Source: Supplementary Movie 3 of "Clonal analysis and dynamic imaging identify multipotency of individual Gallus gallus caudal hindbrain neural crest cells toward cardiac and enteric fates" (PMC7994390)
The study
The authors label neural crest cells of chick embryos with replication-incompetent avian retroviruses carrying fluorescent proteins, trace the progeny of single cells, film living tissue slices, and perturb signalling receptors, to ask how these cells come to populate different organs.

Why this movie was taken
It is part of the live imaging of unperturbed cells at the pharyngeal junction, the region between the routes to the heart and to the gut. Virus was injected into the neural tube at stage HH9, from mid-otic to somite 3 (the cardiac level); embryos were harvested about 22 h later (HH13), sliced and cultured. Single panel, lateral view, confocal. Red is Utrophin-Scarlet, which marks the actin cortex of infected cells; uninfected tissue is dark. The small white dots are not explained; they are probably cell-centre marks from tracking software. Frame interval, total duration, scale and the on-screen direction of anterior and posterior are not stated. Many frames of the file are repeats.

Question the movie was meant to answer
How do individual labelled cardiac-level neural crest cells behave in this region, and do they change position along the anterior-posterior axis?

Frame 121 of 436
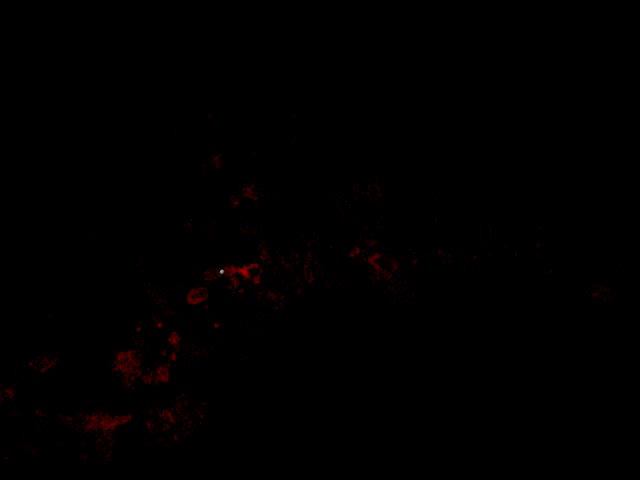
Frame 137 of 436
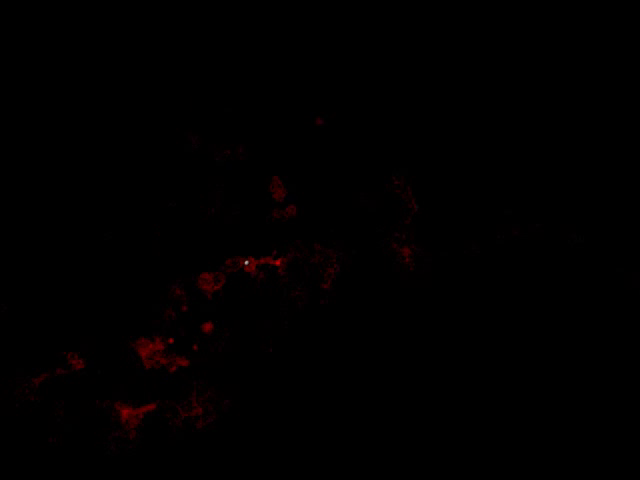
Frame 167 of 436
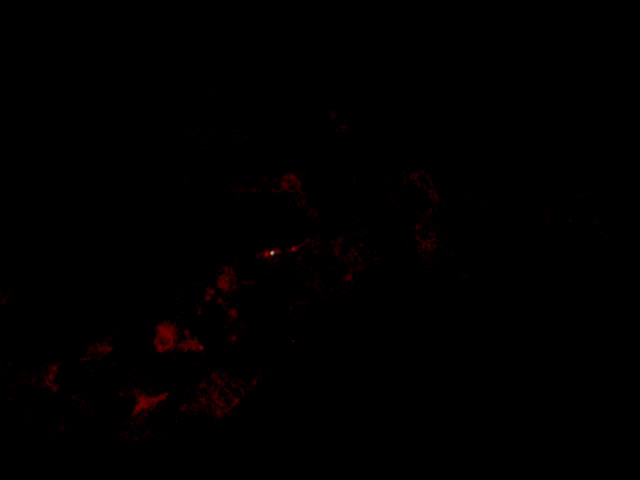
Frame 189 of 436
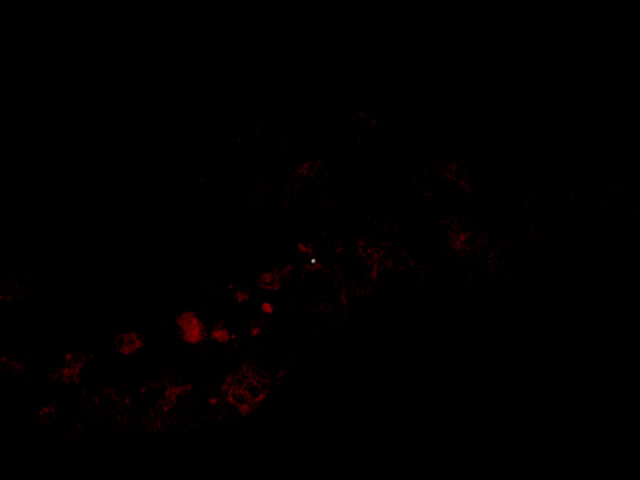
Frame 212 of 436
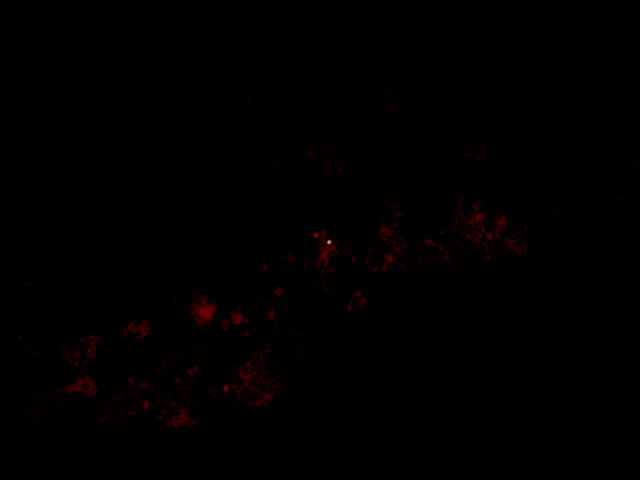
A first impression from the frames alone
The tracked cell leaves the labelled stream sideways, at a possible fork between two routes. Seen in frames: at 121 the cell lies in line with the arc, linking its lower arm to the central cluster. From about 223 it lies off the line, and by 347-433 a clear dark gap separates it from the arc. A sparse string of small labelled cells or fragments persists farther out on the same side, and the fronts built at 358-399 point toward them. At 429 a new process bends back toward the arc. Inference: the cell may be moving between a dense stream and a sparse side path and sampling both, which is notable at a junction of heart and gut routes. The arc also reshapes, and cells entering focus on its far edge could exaggerate the gap.

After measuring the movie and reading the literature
Stream-edge cell ends up slightly outside its stream
One tracked crest cell on the outer edge of a moving stream mostly travels with and ahead of its neighbours and ends up across a dark gap from them, but its net sideways gain on them is under one cell width and nothing shows it choosing between two routes.

The tests that a fork needs come first. A second path would need a counterstain, a choice would need the cell's destination, and a rule would need more than one cell. None can be had from this movie, and none of the three other movies is testable. The one test that could be run, whether the cell gains sideways on its neighbours, came out weak: between about frame 137 and the end the net gain is -5 to +14 pixels depending on which patches are used, less than one cell body.

What is seen is one cell in one movie. It lies on the outer edge of the labelled arc at nearly all early timepoints and is in line with it only around 129-144. The whole labelled field moves: by frame 212 the patches have shifted by (+124,-118) pixels and the cell by (+170,-118), with strongly correlated steps. The patch method recovered a known shift exactly in 3 of 3 frames. The cell's own gain is mainly forward along the arc, 106-136 pixels.

Sideways motion comes in spells. In 2 of 7 intervals the cell moves outward beyond nearly all nearby patches, in 2 of 7 inward, and in 3 it is unremarkable. The last outward spell, about one cell width, starts from an inward low point. Lower lanes of label sink beneath the cell at about 212-347, so the arc's own change adds to the gap.

Several measurements favour the first reader. From 189 at least 96% of local signal lies below the cell, and a fitted midline puts it 94 pixels out at the end, though that fit jumps. At a high threshold the gap is already present at 347, while at a low threshold it narrows to 0 at 309 and 15-25 at 317-347 before widening. Some label lies on the outer side at 20 of 21 sampled times. The loop and the later process are visible. Depth or identity is uncertain at 182-204, when the cell is a dim fragment.

The paper plots this track in Fig. 4n, late turn included, as posterior migration along the gut. It does not show the stream. Its model places gut posterior and heart ventral, so an upward shift fits neither arrow if up is dorsal. Stream exchange and solitary wandering are known. What remains new is the comparison with neighbours.

The cause of the shared motion is untested: migration, tissue change and drift look alike here. The fork is not supported.

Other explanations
1. Departure onto a second path, sampling both (the finding's reading). It needs: (a) net outward gain over neighbours, run, came out at -5 to +14 px, against it; (b) a second path, needs counterstain, cannot be run; (c) destination, needs longer filming, cannot be run; (d) a second cell doing it, none testable in 3 other movies. For: 2 of 7 intervals, loop and later process. About 5%. 
2. Random wandering of an edge cell. For: outward and inward spells alternate, and the paper reports stochastic movement, in transverse views. No formal random-walk test was run on this cell. About 50% for the late excursion alone; compatible with the best explanation. 
3. Depth change or track handover at 182-219. For: dimming, dot off the signal. Against: dot steps stay at or under about 20 px and the cell is clear after 219. Depth cannot be read from a projection. About 20% as a contributor; it does not explain 347-429. 
4. Newly visible label at the stream edge redefines the gap. For: stream signal rises from 116k to a peak of 454k, and the gap depends on threshold. Likely contributor to gap width, not to the cell's outward motion. 
The rivals overlap, so figures do not sum to one.

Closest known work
PMC7994390 (opened): nearest; same movie and track, read as posterior migration along the gut. Left as new: only the comparison with neighbouring label, which shows shared motion and a small net sideways gain. 
PMC12862124 (opened): reports that chick time-lapse has shown a few cranial crest cells exchanged between r4 and r6 streams over 50-100 um, and models escape. Same kind of behaviour; differs in level, and no second stream is seen here. 
PMC4101823 (opened): individual enteric crest cells vary in direction and transiently solitary ones follow an undirected random walk; mouse gut, later stage. 
PMC3224755 (opened): mouse crest cells sometimes slow or wander. 
PMC5728719, PMC6497294 and PMC5159958: search results only, not opened.

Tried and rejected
Quadratic midline distance: favours the finding (7-10 px to 94 px) but the fit jumps about 50 px in two timepoints. Whole-frame phase correlation failed on a software argument, replaced by patch matching. Nearest-label gap depends on threshold. A search for an image edge or tile seam in Movie 3 to separate drift from tissue motion found none. Movie 4 field motion was +68,+18 px in total but matched badly at 159-167, 287-294 and 324-332, so no claim rests on it. My earlier statements that the outer objects recur as different blobs, and that the gap is smallest exactly at 347, went beyond the measurements and are withdrawn. Not run: single-cell segmentation of neighbours, a curved local axis, a random-walk test, whether the second dot is a daughter. Not possible here: depth, counterstain, destination.

